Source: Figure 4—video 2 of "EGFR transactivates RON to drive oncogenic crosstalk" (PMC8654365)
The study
The authors use biochemistry, mutants, electron microscopy and live single-particle tracking in human A431 and HEK-293 cells expressing HA-tagged RON to ask whether and how EGFR and RON communicate.

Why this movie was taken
It is an example of two-color quantum dot (QD) tracking on a live A431 cell stably expressing HA-RON, with endogenous EGFR. Green: QD605-EGF, marking ligand-bound EGFR. Magenta: QD655 on an anti-HA Fab, marking RON (the figure legend swaps the two QD colors; the movie caption and methods agree with the assignment used here). Labeling is sparse, so spots are meant to be single labeled receptors. Overlapping green and magenta look whitish. Colored tails show each QD's previous 10 localizations. Single panel, widefield, apical surface, 34–36 °C, 20 frames per s, contrast enhanced. Axes are in µm (field about 3.3 µm wide); the printed clock runs from 26.35 to 49.95 s.

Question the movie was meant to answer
How do a single EGF-bound EGFR and a single RON move relative to each other on the live cell membrane?

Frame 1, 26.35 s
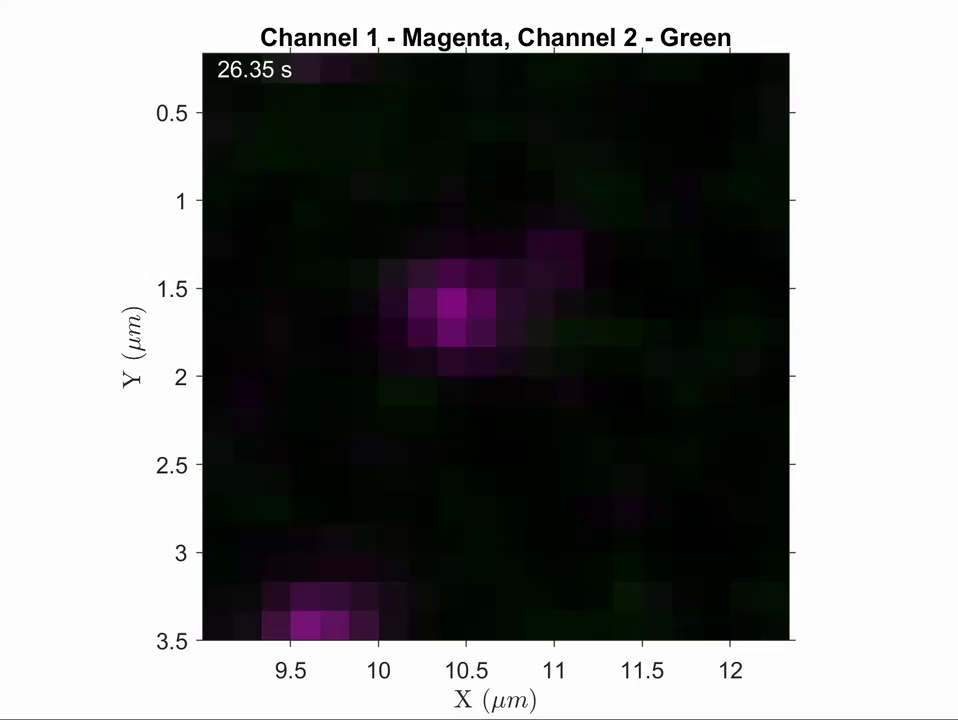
Two receptor tyrosine kinases from different families share this apical plasma membrane: EGFR, which dimerizes and trans-phosphorylates when it binds EGF, and RON, a MET-family receptor whose own ligand is MSP. Each crosses the bilayer once and diffuses laterally, slowed by the cortical actin beneath and by partners it binds. The experiment asks whether an EGF-occupied EGFR and a RON merely pass each other or physically associate. Chance encounters should separate within a few frames, whereas a complex should make the two move together, staying within localization error over many steps, and probably more slowly.

At this moment RON is present without a detectable EGF-bound partner. One RON dot stands out near the middle of the patch, a second lies about 2 µm away at its edge, and a weaker RON signal, possibly another receptor that is dim or blinking, sits beside the first. QD-EGF does not rise above background, so no labeled EGFR is here yet, or its dot is in a dark blink. The membrane is not empty of EGFR: A431 cells are known to carry over a million copies, nearly all unlabeled here, so RON may already have unseen neighbors. A single frame cannot tell whether these RONs are mobile or confined.

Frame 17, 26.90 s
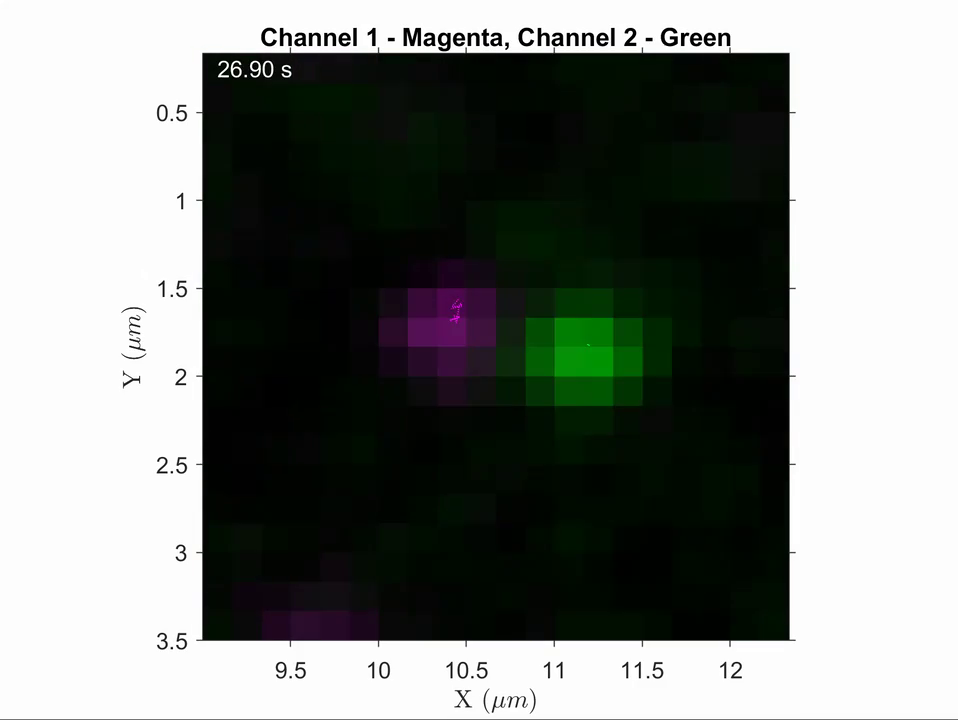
An EGF-occupied EGFR now shares this patch of membrane with RON, but the two are not yet together: their centers lie about 0.8 µm apart, far beyond the reach of a receptor complex. The EGFR signal rises to full strength within about 0.15 s, more than a micrometer inside the patch edge. Known EGFR diffusion is too slow to carry it in that fast, so its QD probably left a dark blink, or a QD-EGF just bound here from solution. Its track has barely begun, so its mobility is unknown.

The central RON stays within roughly 0.1 µm over half a second, a few short back-and-forth steps plus one small shift. A freely diffusing receptor would probably have covered several times that distance, so this RON is slow or confined, perhaps by the actin cortex or unlabeled partners. Visible EGFR is therefore not needed for its slowness. The weaker RON neighbor fades out, either blinking off or leaving focus.

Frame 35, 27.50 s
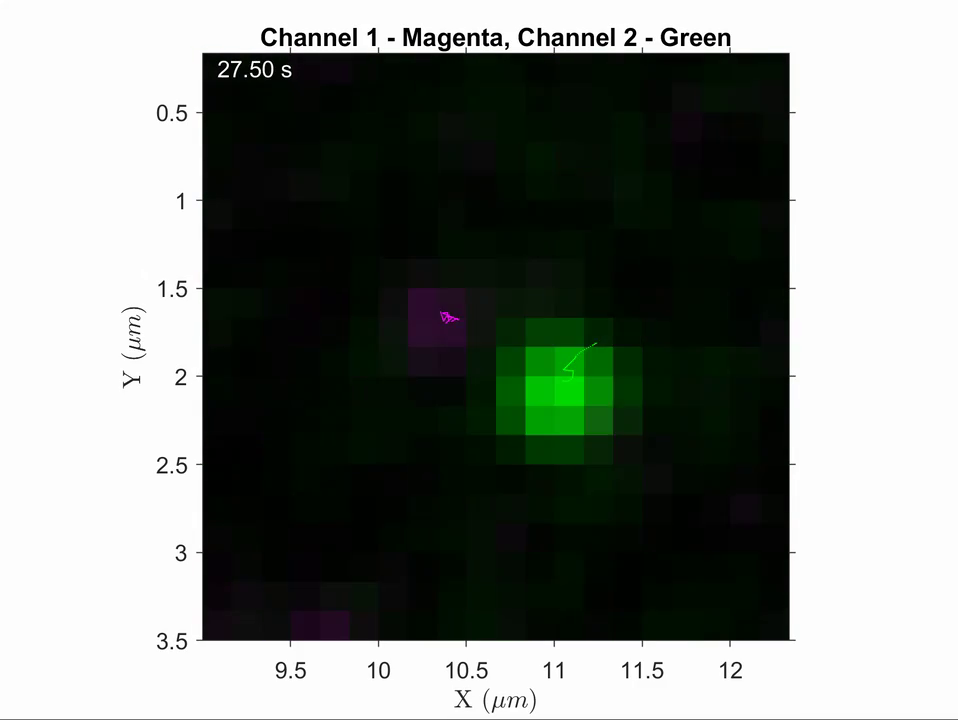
The EGF-bound EGFR wanders through the membrane while RON stays almost in place, so the two still move independently. EGFR makes short, turning steps and ends about 0.25 µm from where it was 0.6 s earlier. That is roughly what slow Brownian diffusion would give (very roughly 0.02–0.03 µm²/s, from one short track), in the range reported for ligand-bound EGFR in other single-particle work. Its path runs mostly past RON rather than toward it, leaving the gap near 0.8 µm, so nothing here suggests attraction or complex formation.

RON's positions have tightened into a knot about 0.1 µm across, not much larger than localization error probably allows, which strengthens the case that it is confined or tethered without this EGFR. Its signal nearly vanishes at 27.10 s and returns in the same spot by 27.15 s, as expected if a single QD blinked on a receptor that stayed put. What holds RON, whether the cortex, other RONs or unlabeled EGFR, remains unseen.

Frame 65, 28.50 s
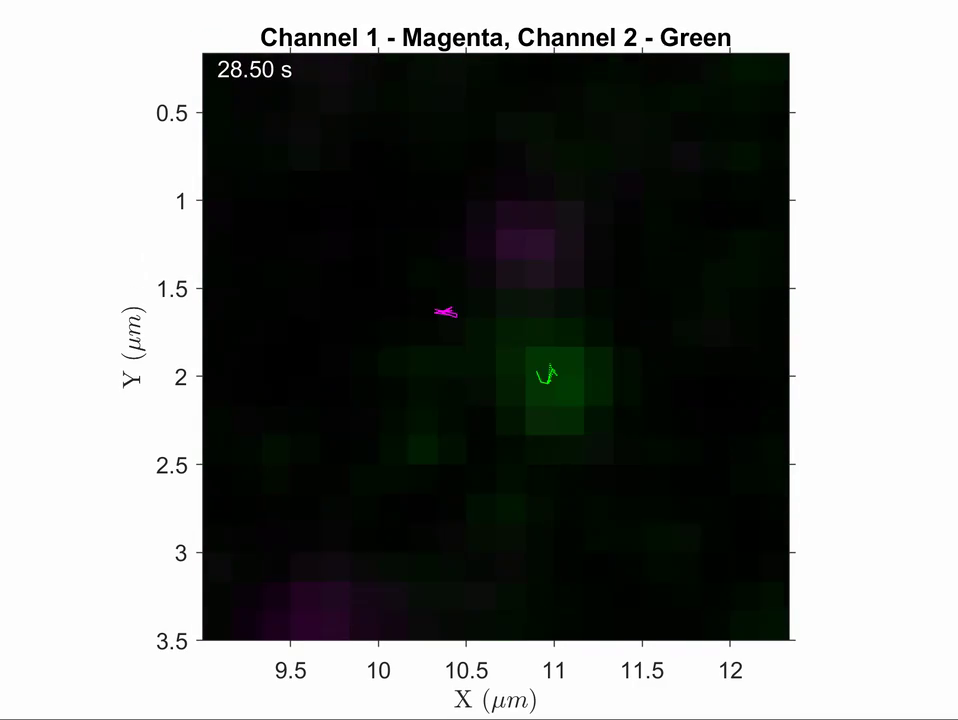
The EGF-bound EGFR slows while still well away from RON, so both receptors are now nearly stationary but separate. EGFR first moves about 0.15 µm, slightly narrowing the gap to RON to roughly 0.7 µm. From about 27.95 s it turns back and forth within about 0.1 µm, less than its earlier mobility would predict. Chance could do this in so short a track. Transient trapping by the cortex or pairing with an unlabeled EGFR would look the same, so slowing alone is not a sign of binding RON.

RON keeps to the same 0.1 µm knot, then its QD goes dark at 28.50 s, most likely a blink.

A fainter RON signal appears by 28.15 s about 0.8 µm from the central RON and is still present, somewhat shifted, at 28.50 s. The two are visible together, so the first RON did not jump there. It is probably a second RON, too dim or intermittent to have a track yet.

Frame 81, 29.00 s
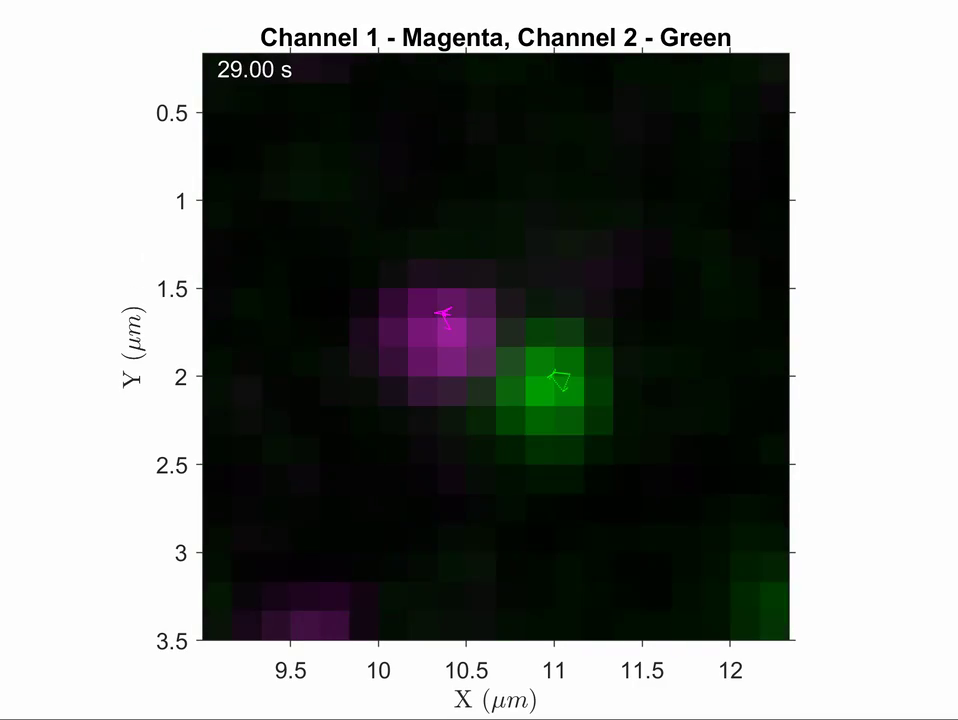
RON comes out of its dark state almost where it vanished, so it is still held in a small membrane domain, and EGF-bound EGFR remains a separate neighbor. RON is missing through 28.75 s and bright again by 28.90 s, displaced only about 0.1 µm from its earlier knot. This supports a QD blink on a receptor that stayed put, though the small shift suggests that it can still move a little within its confinement or that the confinement itself drifts.

EGFR makes a step of about 0.1 µm and loops back, keeping its local, turning motion. The centers remain about 0.65 µm apart: their blurred spots touch, but the receptors do not. Two slow receptors this close could be held independently by the cortex or unlabeled partners.

The fainter RON fades by about 28.75 s without gaining a track, so its mobility stays unknown. An EGF signal appears at the patch edge by 29.00 s, probably another labeled EGFR entering or unblinking.

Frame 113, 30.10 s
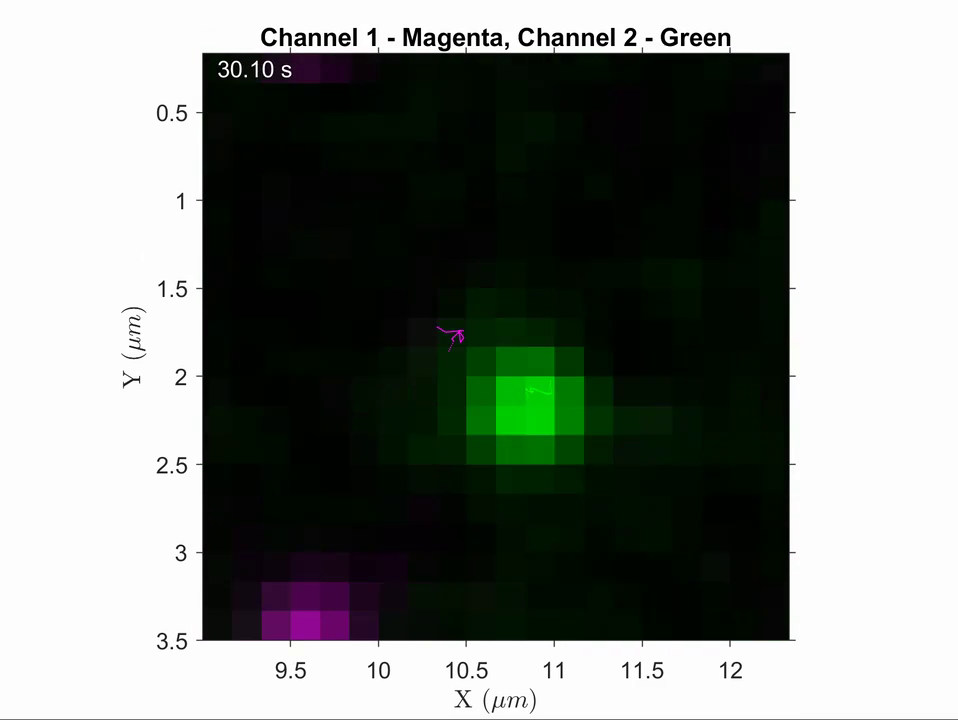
The EGF-bound EGFR creeps closer to RON, but the two are still neighbors rather than a complex. EGFR keeps its short, turning steps and shifts about 0.15 µm, mostly toward RON, while RON moves less than 0.1 µm in return. Their centers come to about 0.5 µm apart by 29.95 s. The blurred spots then overlap at their edges, yet receptors in contact would be separated by only tens of nanometers. Slow diffusion alone could close this gap in a second, so no attraction is needed.

RON dims around 29.40–29.55 s, recovers in place by 29.70 s and is dark at 30.10 s, again probably blinking, so any further approach is unseen at this moment.

Another RON, about 2 µm away at the patch edge, also stays nearly fixed with no labeled EGFR beside it. This fits slow RON motion not requiring EGF-bound EGFR, although unlabeled partners are possible. The EGF signal seen at the patch edge at 29.00 s is gone by 29.15 s, too brief to assign to a receptor.

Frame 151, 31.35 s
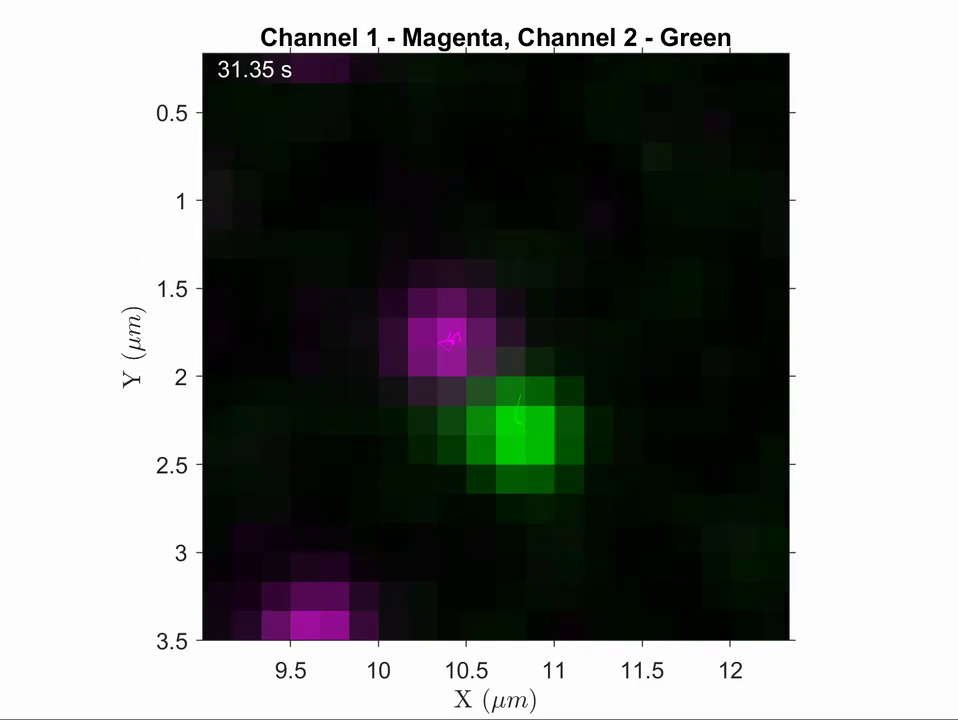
The EGF-bound EGFR jumps away from RON, so its earlier approach did not lead to capture. EGFR jitters in place until about 30.80 s, covers about 0.17 µm by 30.90 s, mostly away from RON, and then hardly moves at all. The gap widens again to about 0.65 µm. Coming nearer and then retreating while RON stays put is what independent motion would give. The step is about twice what its average diffusion would predict for 0.1 s, and it ends in a sudden stop. That could reflect hopping between cortical compartments, or release from one unlabeled partner and capture by another, though a single step of this size could still be chance.

RON's QD stays dark or dim for most of the interval, flickers weakly from about 30.70 s and is bright again at 31.35 s, within about 0.1 µm of where it vanished. Its hold on the membrane therefore outlasts another long blink and does not depend on this EGFR moving with it. The distant RON at the patch edge also remains nearly fixed.

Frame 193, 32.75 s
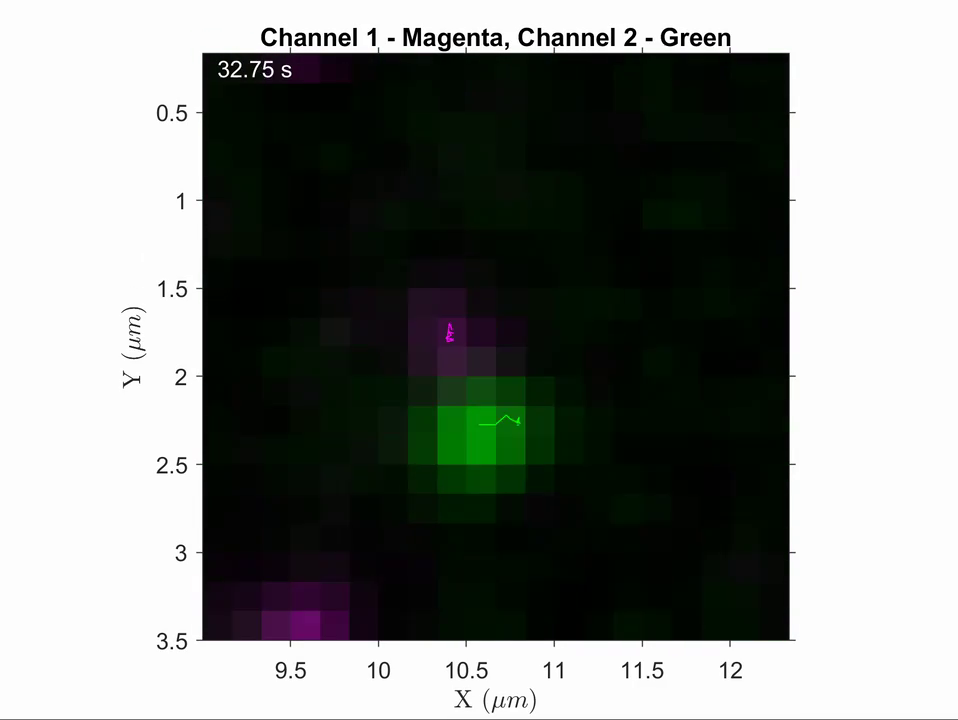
The EGF-bound EGFR is held almost motionless and then breaks loose, all without touching the labeled RON. It has not left the spot where its last step ended at 30.90 s, and until about 32.55 s its localizations scatter by little more than 0.01 µm, no more than localization error, whereas diffusion at its earlier rate would typically have carried it about 0.3 µm. A stop of about 1.6 s makes real trapping far more likely than chance. By 32.75 s it has moved about 0.2 µm in 0.2 s, close to its earlier mobility. The trap was therefore reversible. In other single-particle work EGFR switches between free, confined and immobile states, the immobile one lasting about a second and often at clathrin-coated pits [PMC4648588]. A cortical corral or transient pairing with an unlabeled EGFR would look the same here.

The release carries EGFR mainly past RON, narrowing the gap only from about 0.6 to 0.55 µm. RON's QD is dark or nearly so from about 31.75 to 32.3 s apart from one brief flash, bright by 32.4 s and dim again at 32.75 s, each time within the same roughly 0.1 µm domain. RON does not follow EGFR's step, so they still move independently.

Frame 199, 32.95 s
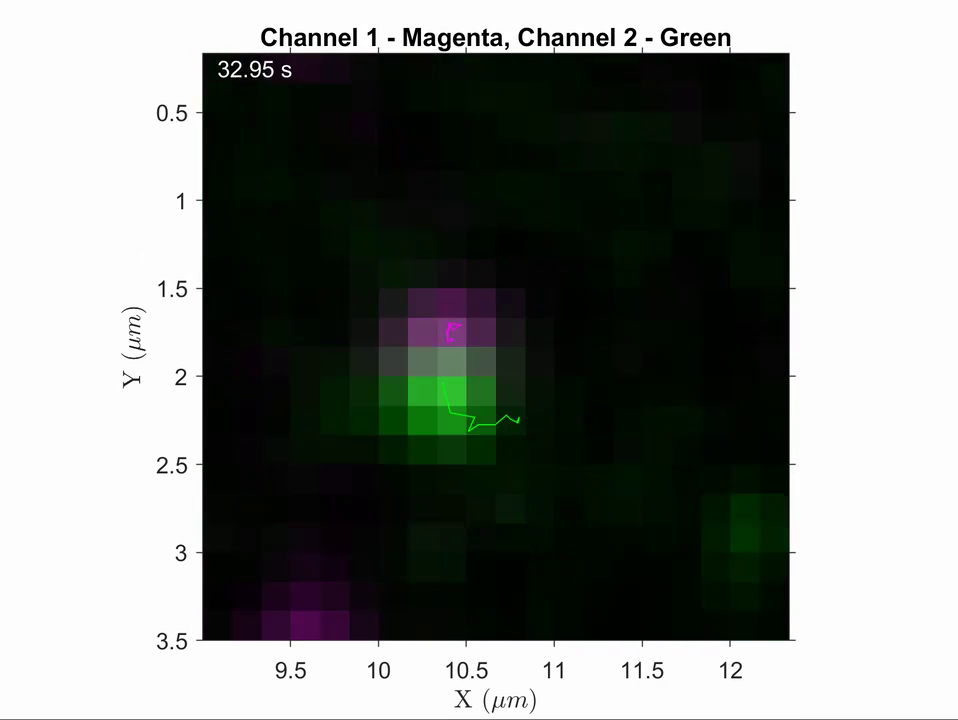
The released EGF-bound EGFR now diffuses up to RON, making its closest approach so far, though the two are not yet a complex. EGFR first continues mostly past RON, doubles back briefly, then turns toward it with a step of nearly 0.2 µm in 0.05 s. The centers close from about 0.55 to roughly 0.3 µm. Their blurred images now overlap broadly, but this gap still exceeds molecular contact.

EGFR moves about 0.3 µm in 0.2 s, roughly twice what its earlier diffusion would predict. It may have entered a freer state after leaving its trap, perhaps by shedding an unlabeled partner, but so few steps could also be a lucky run. The turn toward RON does not by itself show attraction.

RON brightens again and stays within its 0.1 µm domain, so EGFR does nearly all the approaching. If they bind, EGFR should lose this mobility and stay beside RON.

Another EGF signal appears near the patch edge, too far away to take part.

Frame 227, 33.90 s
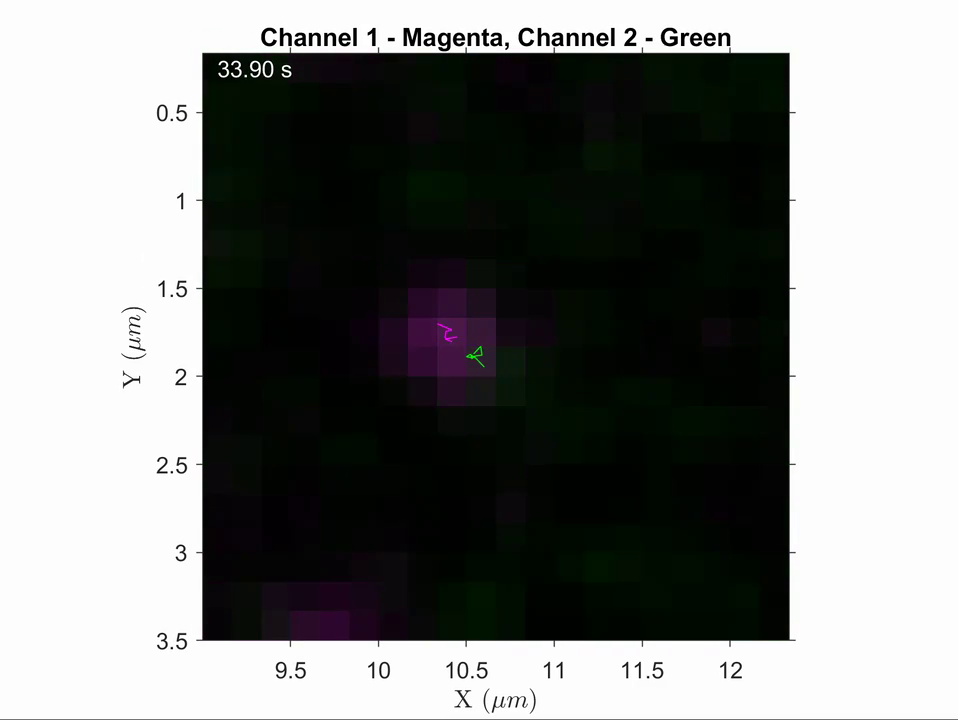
The EGF-bound EGFR stops beside RON, the first hint that the two may interact. It does not come straight in: EGFR first backs off to about 0.4 µm, then turns and closes to about 0.2 µm by 33.40 s. Through at least 33.70 s it stays within roughly 0.1 µm at a nearly constant 0.15–0.2 µm from RON, whereas its recent mobility would probably have carried it farther.

That loss of mobility is what binding would predict, and RON, still in its small domain, could be the anchor. But the steady offset is larger than a receptor complex, unless localization or channel-alignment error accounts for it, and EGFR was trapped before without touching this RON. A shared cortical corral or an unlabeled receptor between them would fit as well. Because RON was already nearly fixed, only shared steps would show that they are joined, and none is clear yet.

At 33.90 s the QD-EGF is almost dark and RON is dim, probably blinking, so whether EGFR is still there is uncertain.

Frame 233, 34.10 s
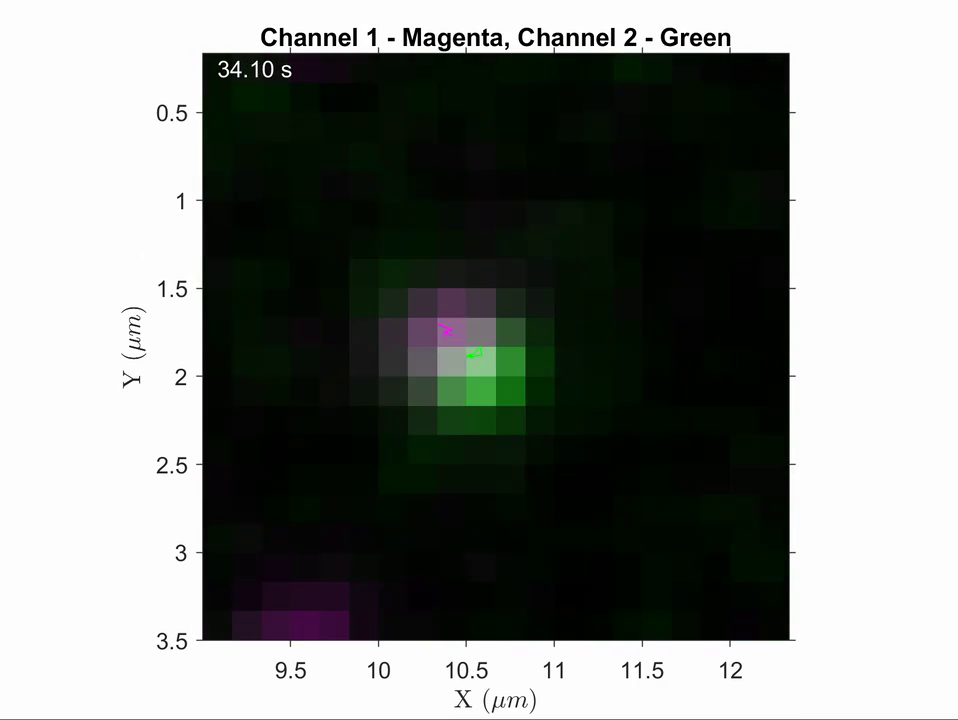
The EGF-bound EGFR is still beside RON after its dark spell, so its stop there outlasts the blink. QD-EGF stays almost dark at 33.95 s, then is bright again by 34.00 s within roughly 0.1 µm of where its track paused. This resolves the earlier doubt: the QD most likely blinked while the receptor stayed, rather than EGF dissociating or EGFR leaving. RON is weak at 34.00 s but clear again at 34.10 s within its small domain. Both receptors then shine together with broadly overlapping signals, their centers still about 0.2 µm apart.

EGFR has now stayed near RON for about 0.7 s. Its recent mobility would probably have carried it farther, but its earlier trap, away from labeled RON, lasted longer. The stay therefore fits binding, a shared cortical corral or an unlabeled go-between equally well. Neither receptor has made a clear step, so the test of whether one moves with the other is still to come.

